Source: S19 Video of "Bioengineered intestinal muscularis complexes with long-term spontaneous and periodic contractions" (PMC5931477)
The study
The authors isolate cells from the muscle layers of mouse and human small intestine (intestinal muscularis cells, IMC: smooth muscle cells, enteric neurons and glia, interstitial cells of Cajal), culture them in a serum-free medium they developed, and test how the cells behave, using video microscopy, staining, gene expression and drugs.

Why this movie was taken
It is part of testing a human version of the medium (without N-acetylcysteine) on cells from donors of different ages. Phase contrast, unlabelled cells, no dye and no applied stimulus; grey-level changes are not a reporter. Clips play one after another, by movie time: 16-week fetal IMC, sample 1 day 14 (0:03–0:17), the same muscularis complex at day 28 (0:17–0:32), sample 2 day 14 (0:32–0:47); then a 12-year-old patient, day 14 (0:50–1:04); infant, day 22 (1:05–1:18) and day 28 (1:19–1:34). Magnification 200x, no scale bar given; room temperature; played at 20x real speed.

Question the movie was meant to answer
Do human IMC in this medium move without stimulation, and if so, with what pattern and timing at each age and culture day?

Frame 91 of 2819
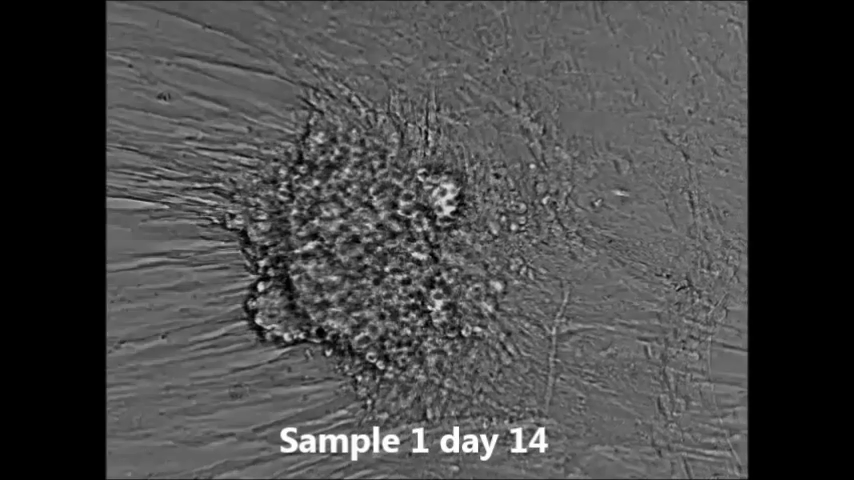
By day 14, muscle-layer cells from a 16-week fetal intestine have assembled into a compact, multilayered mound anchored in a thin sheet of elongated cells. In the intact gut, interstitial cells of Cajal generate rhythmic slow waves that spread through coupled cells and depolarise smooth muscle. Calcium then enters through voltage-gated channels and drives actomyosin shortening, while enteric neurons, supported by glia, adjust when and how strongly the muscle responds. The experiment asks whether dissociated human cells rebuild enough of this circuit to contract with no stimulus, and with what rhythm at each age and culture day.

The mound is crowded with rounded, refractile cell bodies, and long, nearly parallel cells or processes converge on its edge from the surrounding sheet, most clearly along one flank. That alignment suggests the mound is pulling on its attachments, though it could also reflect outgrowth or cells migrating along one another. The spindle-shaped cells are probably smooth muscle or fibroblast-like cells, and the mound may hold neurons, glia and pacemaker cells, but phase contrast cannot identify them. One frame cannot show whether the complex is beating. If it does, room temperature would probably slow its rhythm compared with body temperature.

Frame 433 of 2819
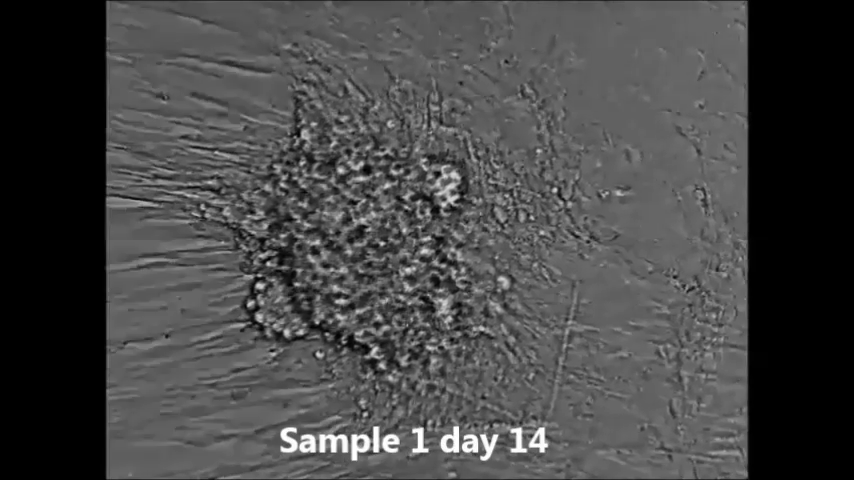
The fetal complex beats, with no stimulus, and keeps a steady rhythm. Over nearly four minutes of real time it contracts twelve times, about every 18 seconds (roughly 3.4 per minute), and successive intervals differ by only a second or so. In each beat the mound and the sheet around it draw together within about three to seven seconds, then relax almost completely before the next. The most mobile parts shift by about a twentieth of the mound's width, while the sheet at the far end of the aligned cells barely moves, which rules out stage drift.

This confirms that the mound pulls on its attachments. Actomyosin shortening, probably in smooth muscle-like cells, would draw the tissue in, and elastic recoil would return it. The moving parts keep step to within about a second, so force or current, or both, must spread through the whole complex; many rounded cells are probably carried passively. In intact human fetal gut at 13 to 15 weeks the contraction pattern persists when neurons are silenced, and neural influence appears at about 18 weeks (PMC10170115), so muscle and pacemaker cells could probably set this beat, though movement alone cannot show it.

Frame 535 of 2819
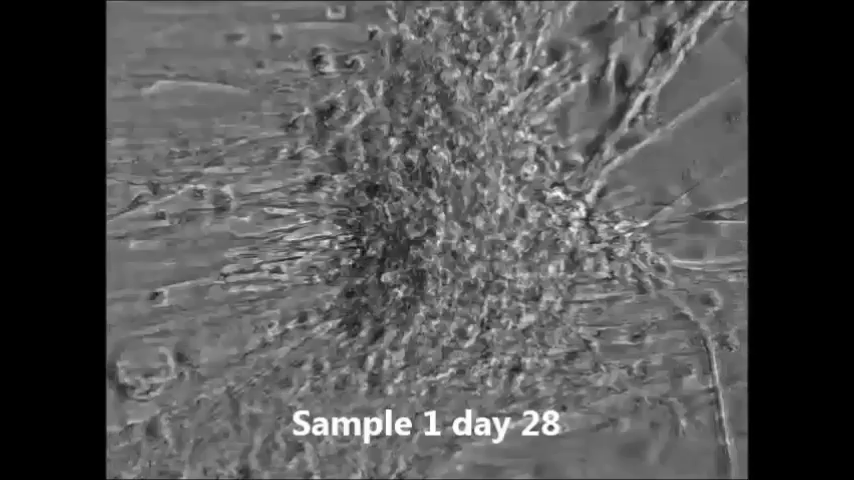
In the last minute or so of the day-14 recording, the fetal complex contracts four more times, about every 16 to 18 seconds, with little loss of strength. The rhythm therefore holds to the end of the clip, over about five minutes in all, as expected if one pacemaking source drives a tissue that recovers fully between beats.

The movie then jumps two weeks, so the new architecture was not built on screen. By day 28 the same complex is a broader, less sharply bounded mass, and thick cords and thin strands fan out from a point on one flank, with nearly bare spaces between some of them. The straight cords are probably under tension, perhaps because repeated pulling gathered the sheet into bundles. They could be muscle-like cells, nerve-and-glia fibres or both. If they carry tension, contraction should tug on them, but this single view cannot show whether the rhythm persists.

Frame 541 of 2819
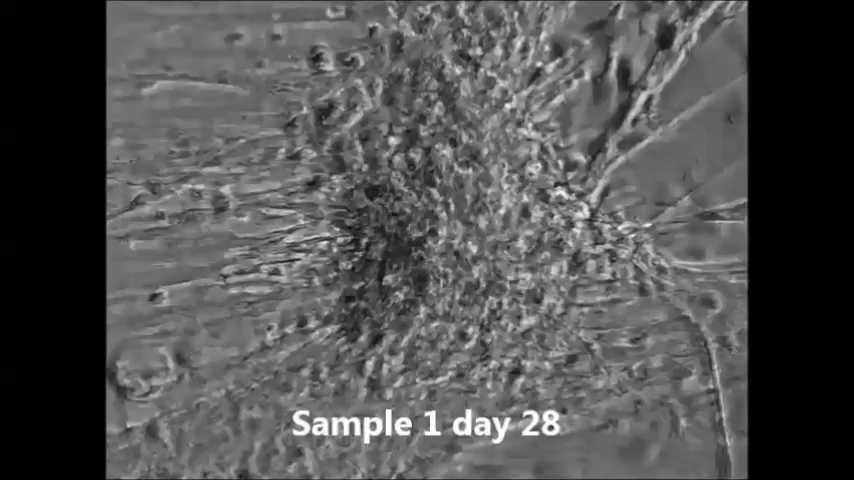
At day 28 the fetal complex is still mechanically active without any stimulus, and over about four seconds of real time it appears to be relaxing. The clustered cells at the cord base and their neighbours shift slightly outward toward the cords, and much of the mass spreads outward from its middle at the same time. The cells beyond the opposite flank move least, so this is deformation rather than stage drift.

Spreading from the middle favours falling tension inside the mass, which lets the stretched cords and sheet draw it back out, over shortening in the cords alone, which would pull mainly one flank. The coherent shift supports the idea that the cords are mechanically tied to the mass, and its speed matches the relaxations seen at day 14. It is a single small, one-way movement with no return yet, so it shows neither a complete contraction cycle nor a rhythm to compare with day 14.

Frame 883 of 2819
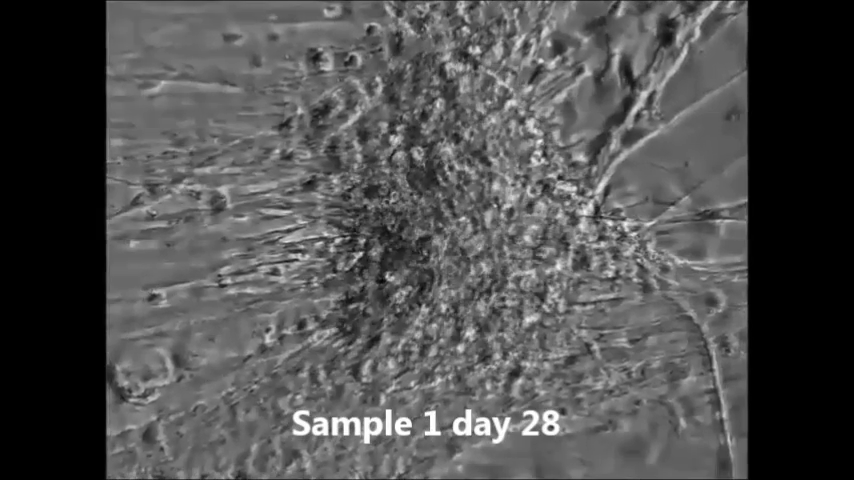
The day-28 fetal complex beats in a regular rhythm, still without a stimulus. Over nearly four minutes of real time it contracts twelve times, about every 19 seconds (roughly 3.2 per minute), with intervals varying by only a second or so. In each beat most of the mass, including the cells where the cords join, is drawn together, then spreads back out; isolated cells far beyond the opposite flank barely move.

The same complex has therefore kept nearly its day-14 pace for two weeks, only about a second slower per beat. It stays contracted for about half of each cycle, against roughly a third at day 14, perhaps because the larger tissue relaxes more slowly or pulls against stiffer cords. Each contraction supplies the inward pull that the earlier outward recoil implied, so contractile cells in the mass probably work against the elastic cords, although some shortening within the cords remains possible. The attachments hold through repeated loading. Such regularity fits a pacemaker, but does not show whether interstitial cells of Cajal or the muscle itself provides it.

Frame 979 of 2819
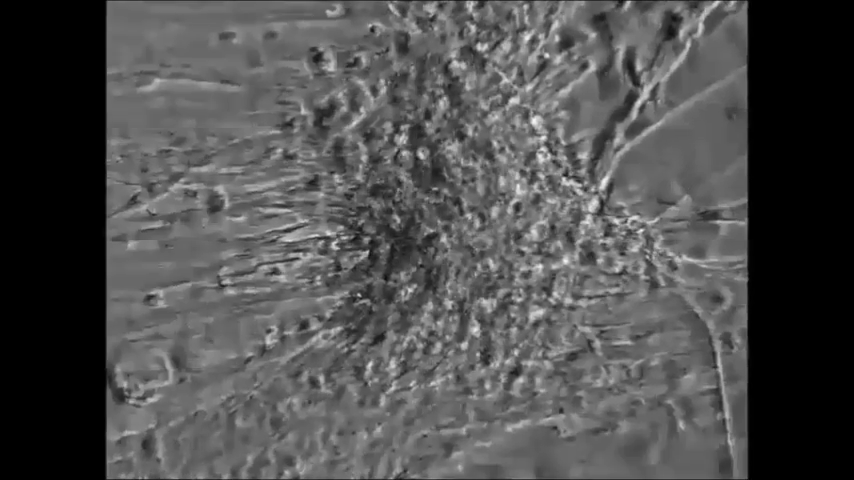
In the last minute or so of the day-28 recording, the fetal complex contracts three more times, about 18 to 19 seconds apart, and relaxes after each. The cord base and neighbouring cell cluster are drawn in and released together, while cells far beyond the opposite flank stay nearly fixed.

The beat has thus lasted the whole clip at one rate and nearly one strength, so it is a regular rhythm of contraction and recoil, not a slow drift in tone. The tissue neither tires nor tears from its cords over about five minutes. Steady timing points to a pacemaking source, but movement does not reveal whether pacemaker cells, neurons or muscle start each beat.

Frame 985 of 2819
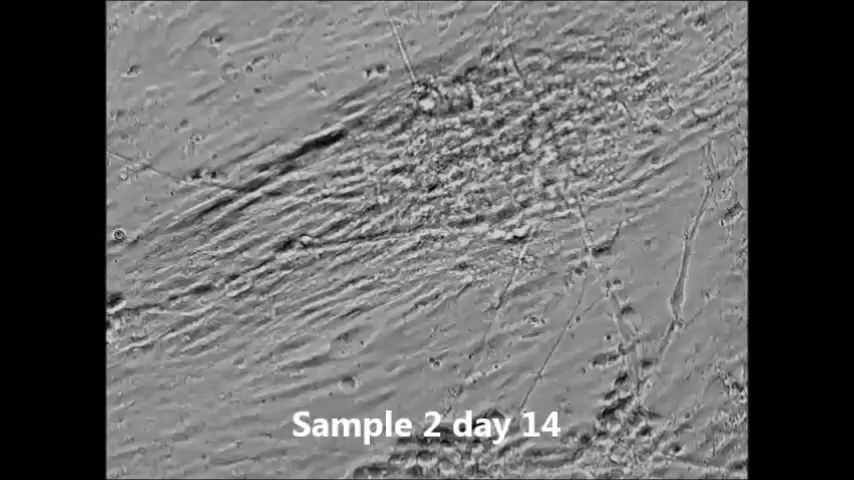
The movie now changes to a second fetal sample at day 14, so the new arrangement is a different culture, not a change in the earlier complex. Here the muscle-layer cells have formed an elongated, band-like mass: long, nearly parallel cells run along its axis and splay out from its end, with smaller, rounded cell bodies crowded over the middle. Sample 1 at the same age in culture was a more compact mound. Shared alignment would let muscle-like cells add their force along one axis, much as they do in intestinal muscle layers, though fibroblasts can align this way too.

Thin, straight strands leave the band at steep angles, and some run toward a second cluster of rounded cells. They are probably nerve-and-glia processes or slender interstitial cells, and could carry signals or tension between the clusters. No contraction can be judged yet; if the band shortens, its ends and these strands should move with it.

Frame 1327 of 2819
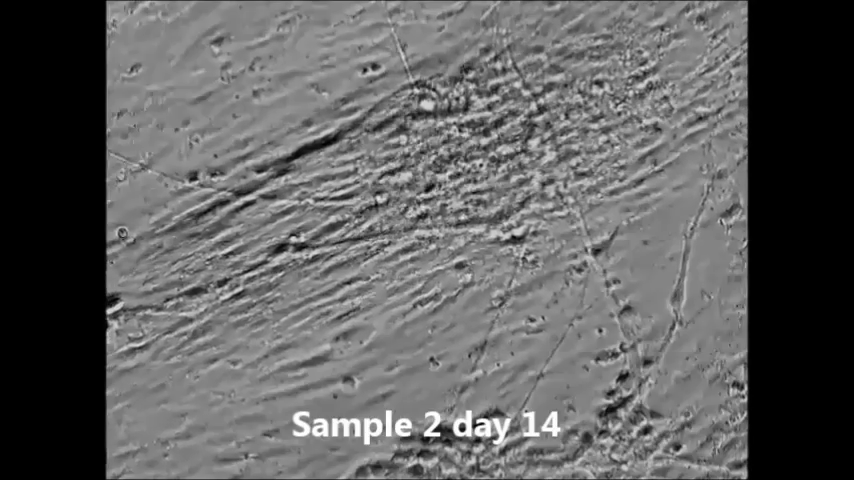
The second fetal sample also beats without a stimulus, and here the band shortens along its own axis. Over nearly four minutes of real time it contracts twelve times, usually every 15 to 18 seconds: the splayed cells at one end and the crowded cells toward the other move toward each other, then slide back. Isolated cells outside the band barely move, so stage drift is unlikely.

The rhythm is less steady than in sample 1. After four beats the band rests for about 40 seconds. When the next beat was due, only a weak movement appears toward the crowded end, and the splayed end stays almost still. A stronger beat then restores the rhythm, and one later interval stretches to about 23 seconds. Perhaps a pacemaking impulse started at or near the crowded end and failed to spread; the longer rest could then have let calcium stores or membrane excitability recover.

Aligned, probably muscle-like cells would add their force along this axis, as expected from their layout. The steep strands toward the second cluster stay almost still, probably because they leave the band near the point where the two ends meet, or are firmly anchored.

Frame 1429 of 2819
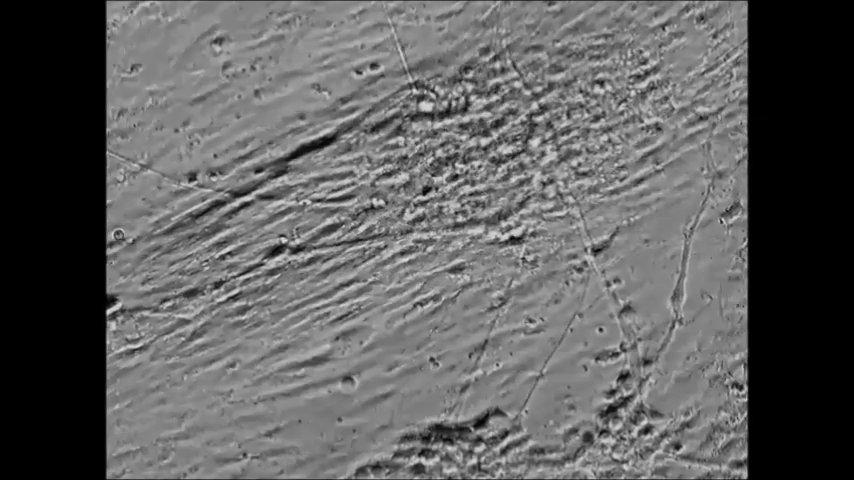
The second fetal sample keeps beating: in a little over a minute it completes three contractions about 17 seconds apart and starts a fourth. Each time the long strand, the bright cells at its end and the cells just below it move toward the band's middle, while the crowded end moves the opposite way to meet them, and both slide back. Isolated cells beyond the band hold still.

No beat is dropped here, so the earlier pause was an interruption and not a sign that the band was failing. Its pace is close to that of sample 1, although the two tissues differ in shape. The timing therefore probably comes from the cells and their shared room-temperature conditions more than from how the tissue is arranged.

A steep strand can now be followed to the edge of the second cluster, so it bridges the two, yet it barely moves and shows no coordinated pulling. Whatever it carries, the second cluster is not visibly drawn along.

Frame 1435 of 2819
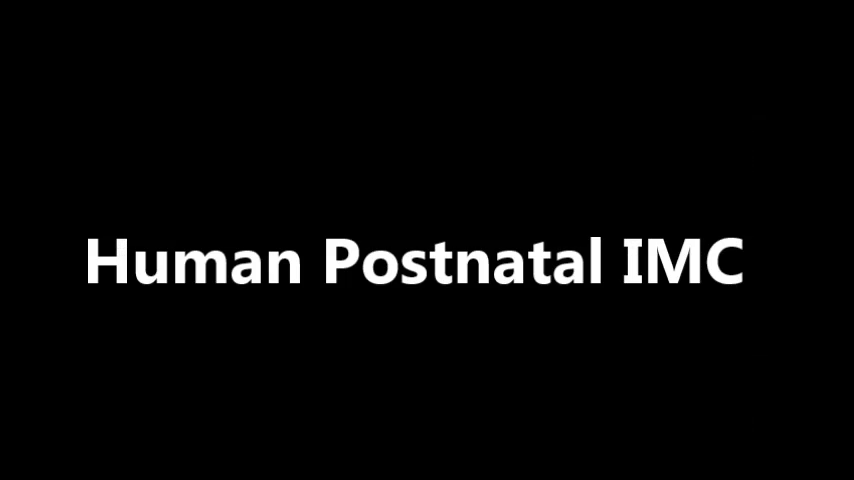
No cells are in view: a title card ends the fetal recordings and introduces muscle-layer cells from donors after birth, so nothing here shows the second fetal band stopping or changing.

So far, fetal cells have beaten without a stimulus in both samples, at about 3.2 to 3.6 contractions per minute whatever the shape of the tissue or the culture day. The next clip, from a 12-year-old at day 14, matches the fetal day-14 clips in culture time but not in donor maturity. In human fetal gut, contractions at 13 to 15 weeks are largely independent of neurons, and neural control begins to appear at about 18 weeks (PMC10170115). Older cells might therefore rebuild a better coordinated rhythm. Equally, mature smooth muscle often loses its contractile character in culture, and older tissue may re-form networks less readily. With so few donors, any difference could also reflect the individual sample rather than age.

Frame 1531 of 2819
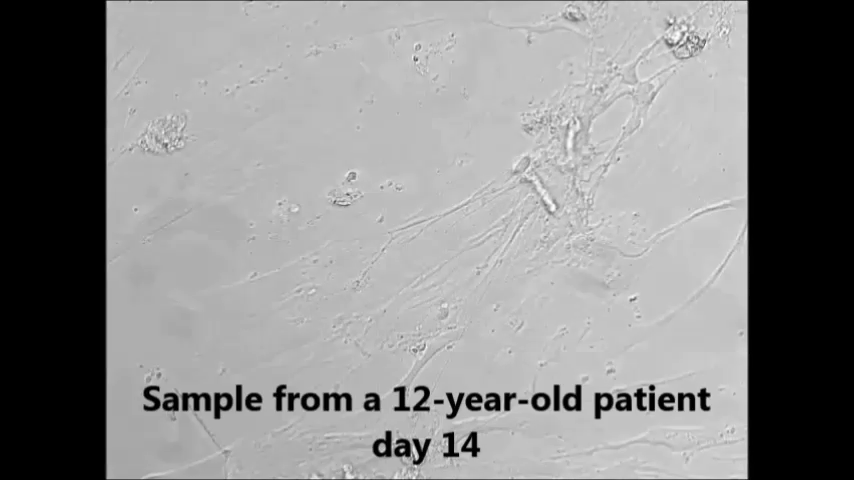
By day 14, muscle-layer cells from the 12-year-old have formed a sparse, open network instead of the compact fetal mound or band. Long, thin cells or processes fan out from a small hub, and on its other side flattened, branching cells join around cell-free gaps and reach a granular clump. Few rounded cells are piled on the hub, and much of the surrounding area holds only very thin, spread cells. Fewer surviving or attaching cells, less clustering, or simply lower plating density could each explain this, so donor age is only one possibility.

The straight processes converging on the hub are probably under tension, and the joined cells could pass force, or current if gap junctions link them. With fewer cells pulling together, any contraction may be weaker, but thin processes resist less and could move visibly. The granular clumps are probably dead cells or tissue remnants. This first view cannot show movement; contraction should shift the hub and its processes together.

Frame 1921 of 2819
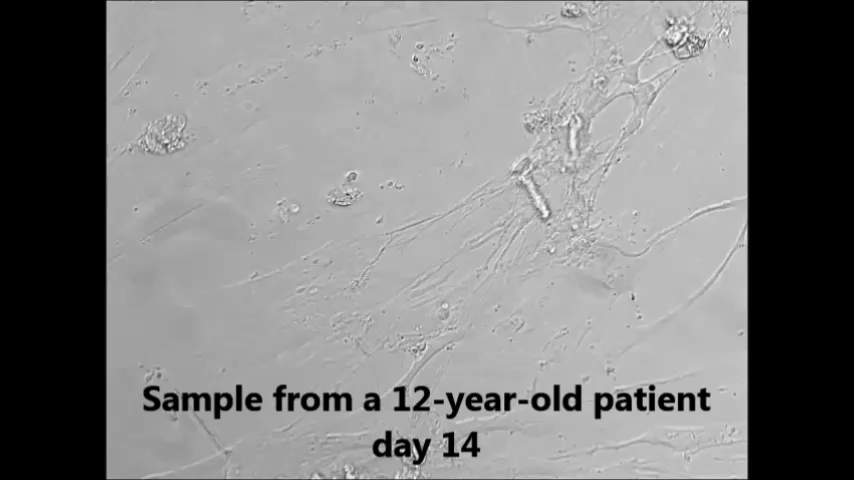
The 12-year-old's network contracts and relaxes without a stimulus, but rarely and only around its hub. Over a little more than four minutes of real time, the hub is already drawn in at the start and eases out over about half a minute, carrying the rod-shaped body toward the fan. It then rests for more than a minute and a half. A contraction follows within a few seconds, relaxes over half a minute or more, and is repeated about 90 seconds later. Each time the inner fan is pulled toward the hub and cells on its other side are drawn in to meet it, moving the rod by about a tenth of its length. The outer fan and the distant clumps hold still, so this is not stage drift.

The first shift toward the fan was thus a recoil. A quick pull with a slow return fits actomyosin shortening against elastic processes, and the rod, perhaps a cell or debris, is probably carried passively. The hub and its processes do move together, as expected. Contractions are several times rarer than in the fetal cultures. Few cells and few contacts could explain that, as could donor age or the individual sample. Two intervals of unequal length do not make a regular rhythm.

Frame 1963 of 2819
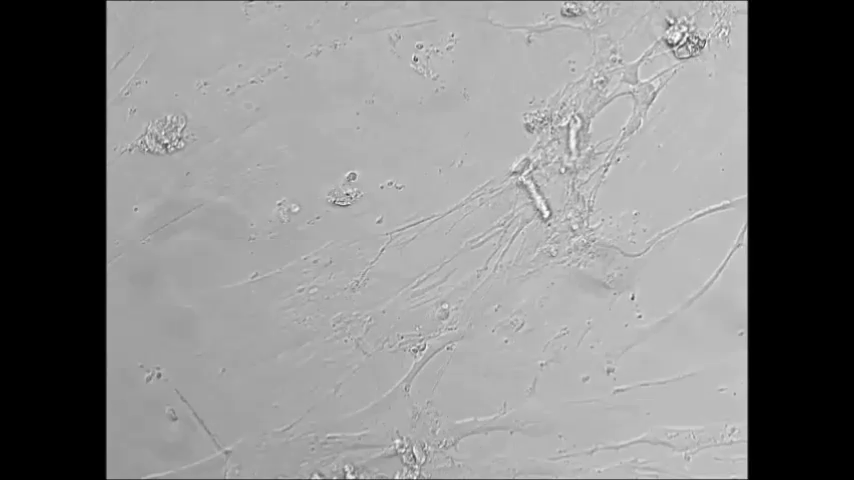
The 12-year-old's network is at rest between contractions over these 28 seconds or so. The rod on the hub stays where the last relaxation left it, with only a trace of further easing, and the inner fan, the joined cells around the gaps and the clumps keep their positions. No new contraction starts, which fits the earlier spacing of a minute and a half or more. In a similar time the fetal cultures would have beaten at least once.

With the caption gone, the lower part of the culture shows long spindle-shaped and branching cells, widely spaced and mostly single, around another granular clump. They are probably smooth muscle-like cells or fibroblasts. So few contacts would leave limited routes for force or current to spread, which may be why contraction stayed confined to the hub.

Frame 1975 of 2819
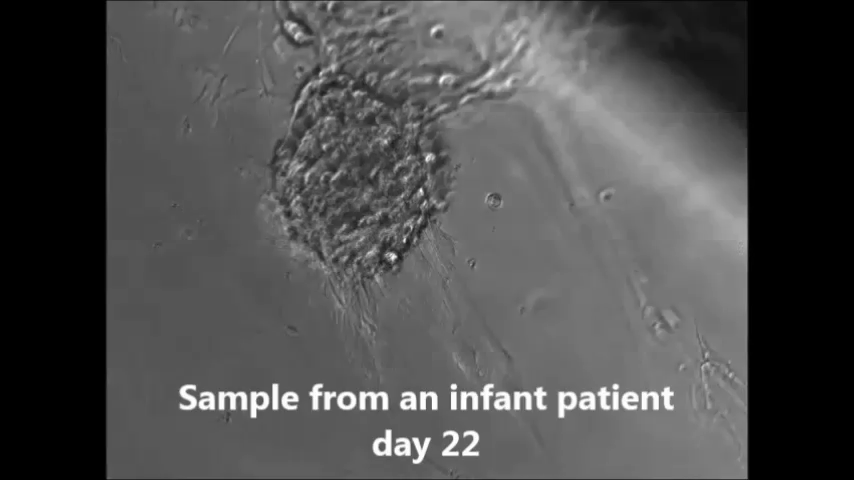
By day 22, muscle-layer cells from the infant have packed into a dense, rounded mass with a sharp edge, closer to fetal sample 1's mound than to the 12-year-old's sparse network, whose hub was at rest when its clip ended. Adhesion between cells, together with actomyosin tension, probably rounded the mass up, although an undissociated tissue fragment could look similar.

Tufts of fine processes anchor its lower edge, and thick cords join the opposite side to more cells beside a dark, out-of-focus region, perhaps the well edge or thick tissue. Piled cells have many contacts through which force, and current if gap junctions are present, could spread, so the mass might contract as a unit, tugging on the tufts and cords. This single view cannot show whether it does. The infant culture is also eight days older than the 12-year-old's, so donor age and culture time are mixed in any comparison.

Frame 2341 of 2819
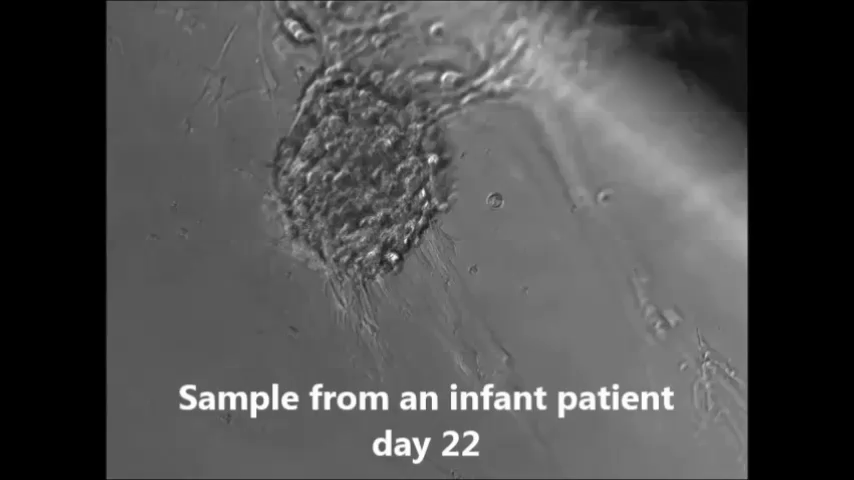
The infant mass contracts repeatedly without a stimulus, with small excursions. Over about four minutes it appears contracted as the clip opens, eases out, and then contracts four more times, about 67, 67 and 50 seconds apart. Each pull takes roughly three to seven seconds and the return half a minute or more. In each, the upper part of the mass sweeps to one side, so the bright flank cell beside the isolated rounded cell is drawn up away from the tufts by about a fiftieth of the mass's width, and the nearby cord base is drawn toward the mass. The bright cell at the lower edge, the tufts and the isolated cell outside stay almost in place.

The expected tug therefore appears at the cords but not at the tufts, probably because the lower edge is firmly anchored and the mass swings over it. A fast pull and slow recoil fit muscle-like cells shortening against elastic attachments. At roughly one contraction a minute, with somewhat uneven intervals, the beat is about three times slower than in the fetal cultures, though more frequent than at 12 years; donor and culture time differ too.

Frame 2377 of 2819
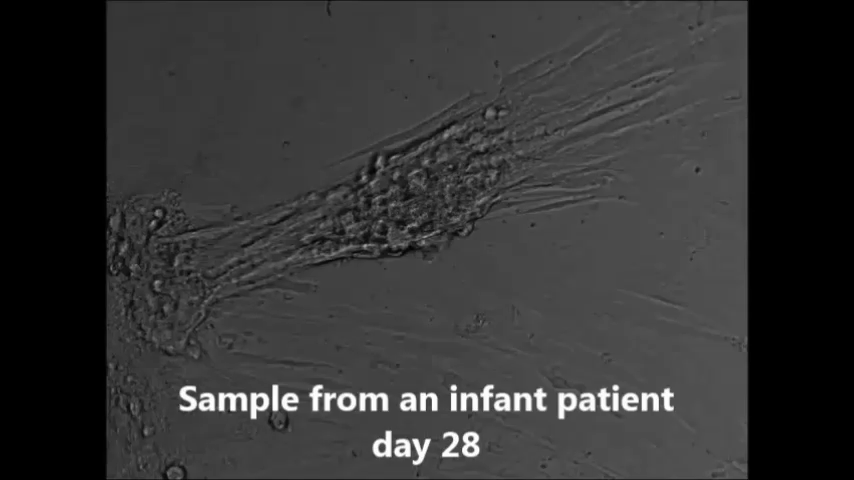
The infant mass finishes relaxing through the last 20 seconds or so at day 22. Its flank cell eases a little farther toward the tufts, completing the slow return from the last contraction, while the tufts themselves stay still. No new contraction begins, as expected when they come about a minute apart.

The movie then jumps to day 28 and a different-looking structure, and nothing shows that it is the same complex. Here the infant cells form a tapered band: rounded cells crowd its middle, long parallel cells or processes gather into a neck joining a second cluster, and others fan out from the far end onto the substrate. Tension between the two anchored ends probably aligned them, as in the second fetal band, though outgrowth along neighbouring cells could contribute. Muscle-like cells arranged this way could add their force along one axis. If they contract, the crowded middle should shift along that axis and tug on the neck or fan; this single view cannot show it.

